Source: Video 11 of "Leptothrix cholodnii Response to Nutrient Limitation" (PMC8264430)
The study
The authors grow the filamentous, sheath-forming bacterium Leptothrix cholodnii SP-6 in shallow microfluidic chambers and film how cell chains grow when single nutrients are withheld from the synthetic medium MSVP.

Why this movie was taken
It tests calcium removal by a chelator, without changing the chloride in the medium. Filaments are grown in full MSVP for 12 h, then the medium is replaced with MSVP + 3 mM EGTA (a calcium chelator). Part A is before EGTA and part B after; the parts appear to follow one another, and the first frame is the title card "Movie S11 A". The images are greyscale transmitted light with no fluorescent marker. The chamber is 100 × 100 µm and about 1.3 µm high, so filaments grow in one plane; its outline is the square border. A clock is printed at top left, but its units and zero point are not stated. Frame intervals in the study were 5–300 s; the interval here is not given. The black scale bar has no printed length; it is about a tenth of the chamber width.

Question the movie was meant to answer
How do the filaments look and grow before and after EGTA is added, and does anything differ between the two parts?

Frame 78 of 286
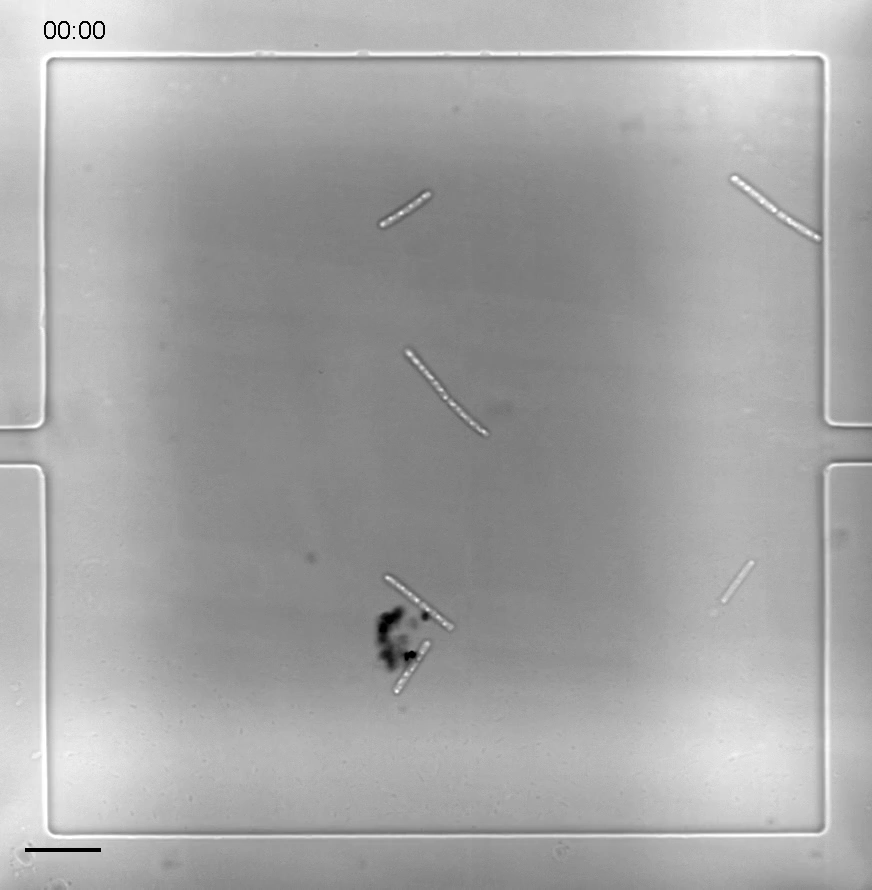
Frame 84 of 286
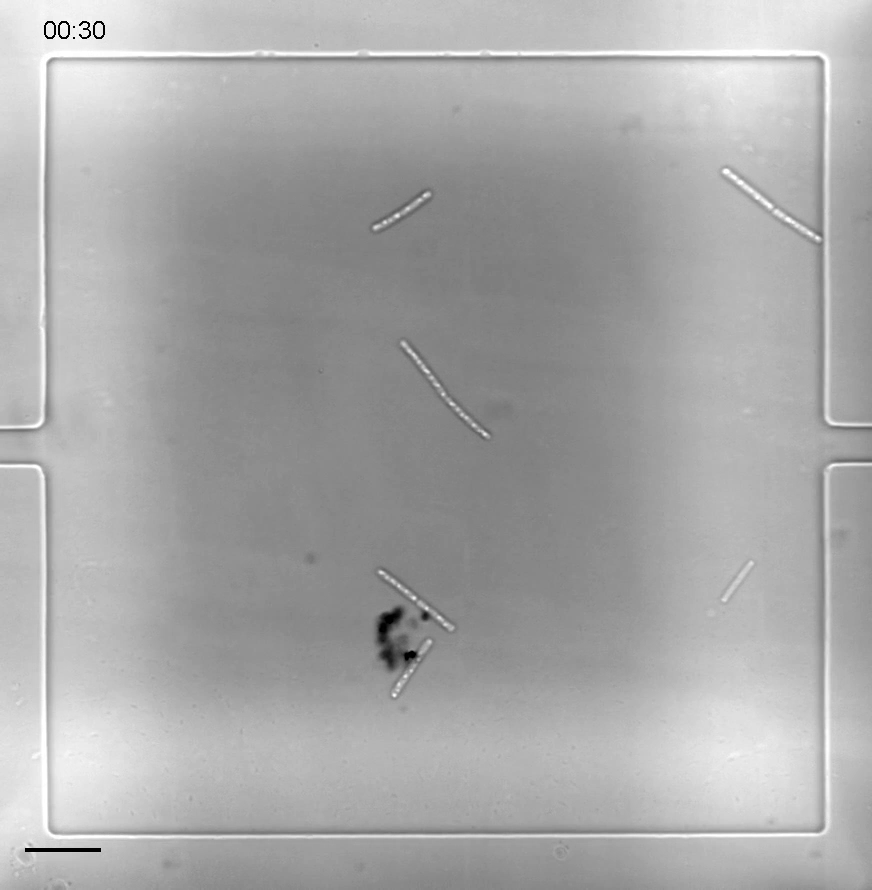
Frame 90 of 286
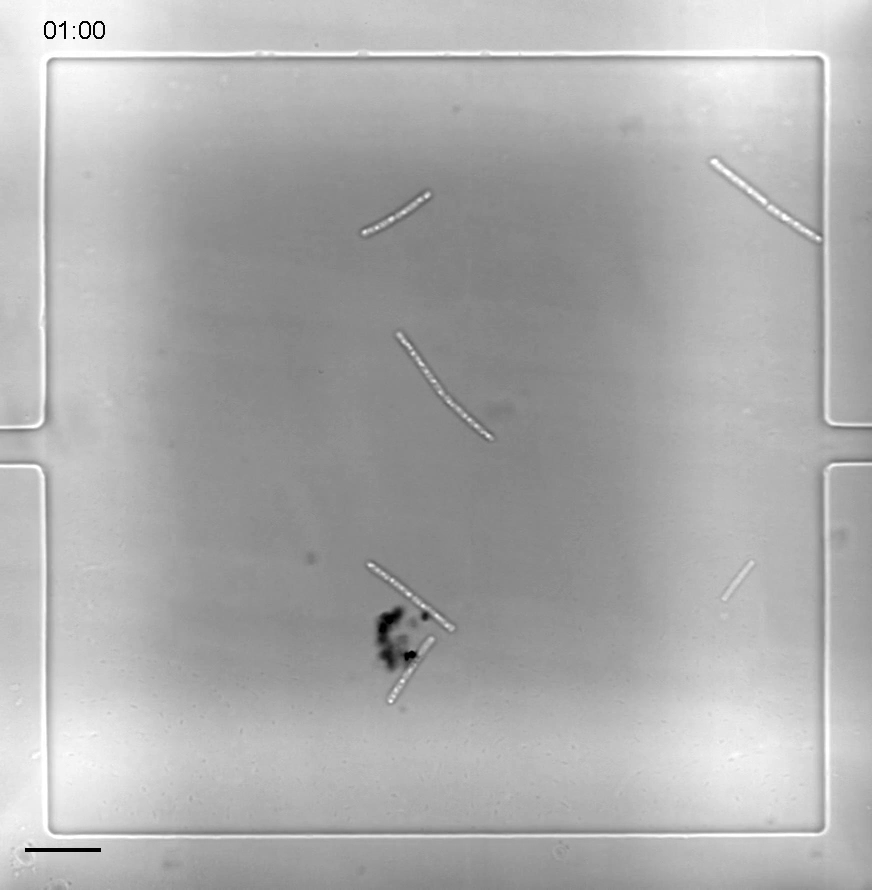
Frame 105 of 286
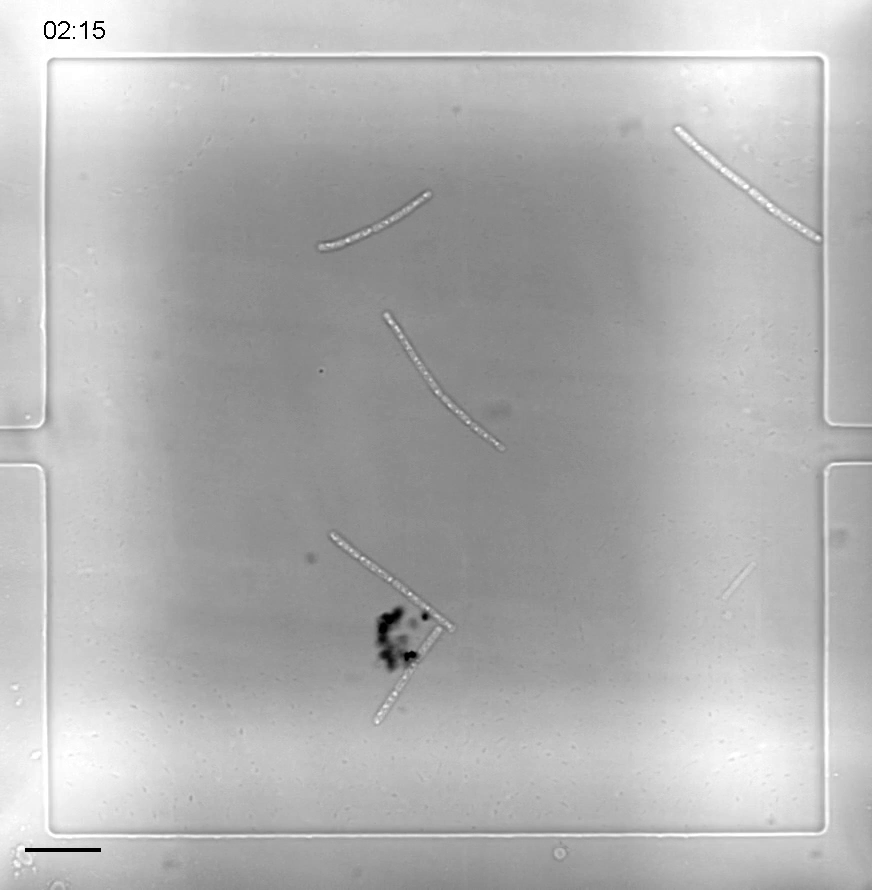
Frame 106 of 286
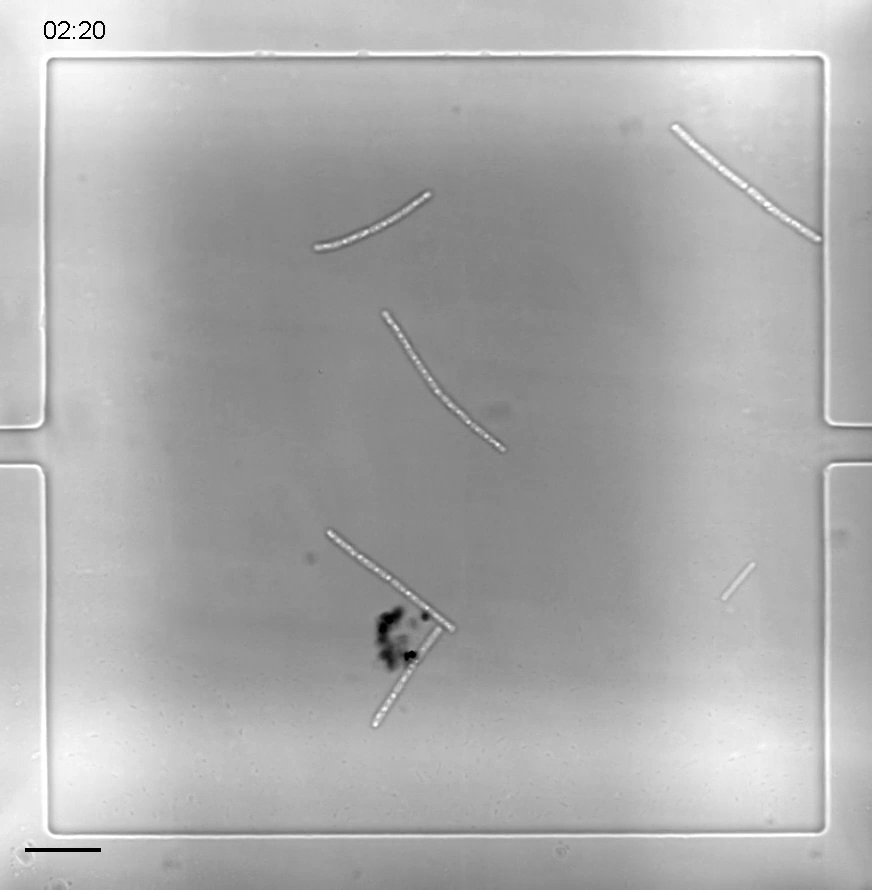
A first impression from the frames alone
Breaks after EGTA fall at junctions already kinked in full medium, possibly the oldest division sites. Seen: at the start of part A the central chain has one visible mid-chain junction. By 03:30-05:05 it has slight kinks about a quarter-length from each end. At part B's 00:00 it is split into four pieces at about these three places, allowing for the small stage shift between parts. The pieces are about 7-10 µm long. The earlier notes treat the breaks as compression failures only. Inference: the pattern resembles a binary division hierarchy, so how long ago a junction formed, or how mature its pole and sheath are, may decide where calcium-dependent cohesion fails. The younger junctions inside each piece, not resolved here, would then be the ones that hold. Positions were read from contact sheets, so the match is approximate.

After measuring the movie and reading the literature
Some bent joints break when calcium is removed
In one of five chains of a sheath-forming bacterium, all three places that had split after calcium was removed were joints already slightly bent beforehand, but the other chains show that neither bending nor a joint's age alone predicts where chains break.

The age of a septum cannot be tested in this unlabelled movie, and the test of bending came out against a general rule: in 4 of 5 chains, breaks are not significantly more bent than random positions. What stands is narrower. In the central chain, 3 of 3 breaks seen after EGTA coincide with notches already bent in full medium.

Leptothrix grows as a chain of cells held by a sheath. After correcting a stage shift of about 6.5 px, the three central gaps lie within about half a micrometre of notches at the end of part A. The middle bend is present from the first frame and the outer two strengthen later. Mean bend at the breaks is 10.1 degrees against 5.2 at random (p=0.015, about 0.07 after correction for five chains). By curvature peak alone, 2 of 3 match closely. The breaking fell between the filmed parts.

Across chains, the sharpest bend sits at a break in 3 of 5, but strong bends in the upper, right and bottom chains did not break, and the upper and lower chains open at unbent junctions.

The age idea has mixed support. The lower chain opens near eighths of its length, with half and quarter gaps becoming widest, yet one outer gap is as wide at first. Order could be followed by eye in 3 chains. The longest-visible junction went first in 1 of 3 (Movie 10 horizontal); in the right chain and Movie 10's diagonal chain a bent junction preceded it. Automated ageing was null, and granules make it uninformative. Full-medium Movie 1 bends without visible breaks in six sampled frames.

It is also unclear whether anything was selected. If cells are about 8.5 um at birth, the four central pieces of 7-10 um could be four cells, and every junction failed. The paper instead says fragments hold at least two cells. Septa inside the pieces are unresolved.

I infer a general loss of cohesion, with bending and confinement sometimes choosing which junction parts first; mechanical stress was not measured. The paper, the nearest one I opened, already reports rapid splintering into almost equal pieces. It does not, in the passages read, relate breaks to earlier bends. Supplementary Figure 11, which shows this experiment, could not be displayed; only its caption was read. The result is a real but single-chain match of a familiar mechanical kind, and age as the deciding factor is not supported.

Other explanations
1) Junction age/maturity decides (about 0.2). The needed test, septum birth times, cannot be run on unlabelled images; the substitute came out null (broken 46.5 vs unbroken 40 frames, p=0.14) and is uninformative because granules mimic septa. For: the middle central notch, visible from f78, breaks; the lower chain's gaps lie at 0.13, 0.25, 0.37, 0.49, 0.72, 0.87, close to eighths, and its half and quarter gaps are the widest by f227 (1.35, 1.86, 2.5 um vs about 0.5); Movie 10's horizontal middle notch steps first. Against: the lower 0.13 gap is at first as wide (0.96 um) as the half and quarter gaps (0.83, 0.90, 0.77); the longest-visible junction went first in only 1 of 3 chains where order could be followed.
2) Every inter-cell junction of the central chain broke, so nothing was selected (about 0.25). For: newly divided cells average about 8.5 um in the paper's plots, so four pieces of 7-10 um could be four cells. Against: the paper says the smallest fragments hold at least two cells, and the lower and bottom chains have pieces of about 4-5 um at f217. Septa inside pieces are unresolved.
3) Stage shift or splice artefact (<0.03): measured and corrected. The central breaks themselves fall in the unfilmed interval between parts.

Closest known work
Nearest opened paper: PMC8264430 (the source). Same: this movie, calcium-dependent breaking, near-equal pieces. Left as new: in one chain, 3 of 3 breaks coincide with notches already bent before EGTA. Abstract or opening only, not opened: PMC5037351 (Leptothrix OUMS1 multicell fragments dissociate and re-aggregate; the read was refused for lack of calls), PMC6533293 (chaining B. subtilis buckles under growth stress), PMC13506060 (bacterial chains in liquid crystals buckle). None of these openings mentions calcium removal or break position by junction age.

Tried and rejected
Automated junction ageing by backtracking dark minima: null overall (p=0.14) and in each chain (upper p=0.052, central 0.70, lower 0.37, bottom 0.71, right 0.38); in central and bottom the broken minima were, if anything, younger. Rejected as a test because granules give equally long-lived minima. Ranking early brightness dips: the deepest at f78-84 lies within 0.03 of a break in 4 of 5 chains (central, bottom, upper, lower) and not at the first break in right; many other deep dips do not break, so no statistic is claimed. Gap calls under about 0.3 um are noise between granules. Right-chain seams are lateral steps that barely register as brightness gaps, so their timing, like that in Movie 10, is by eye. Searches on chain breakage and septal junctions found no direct match.

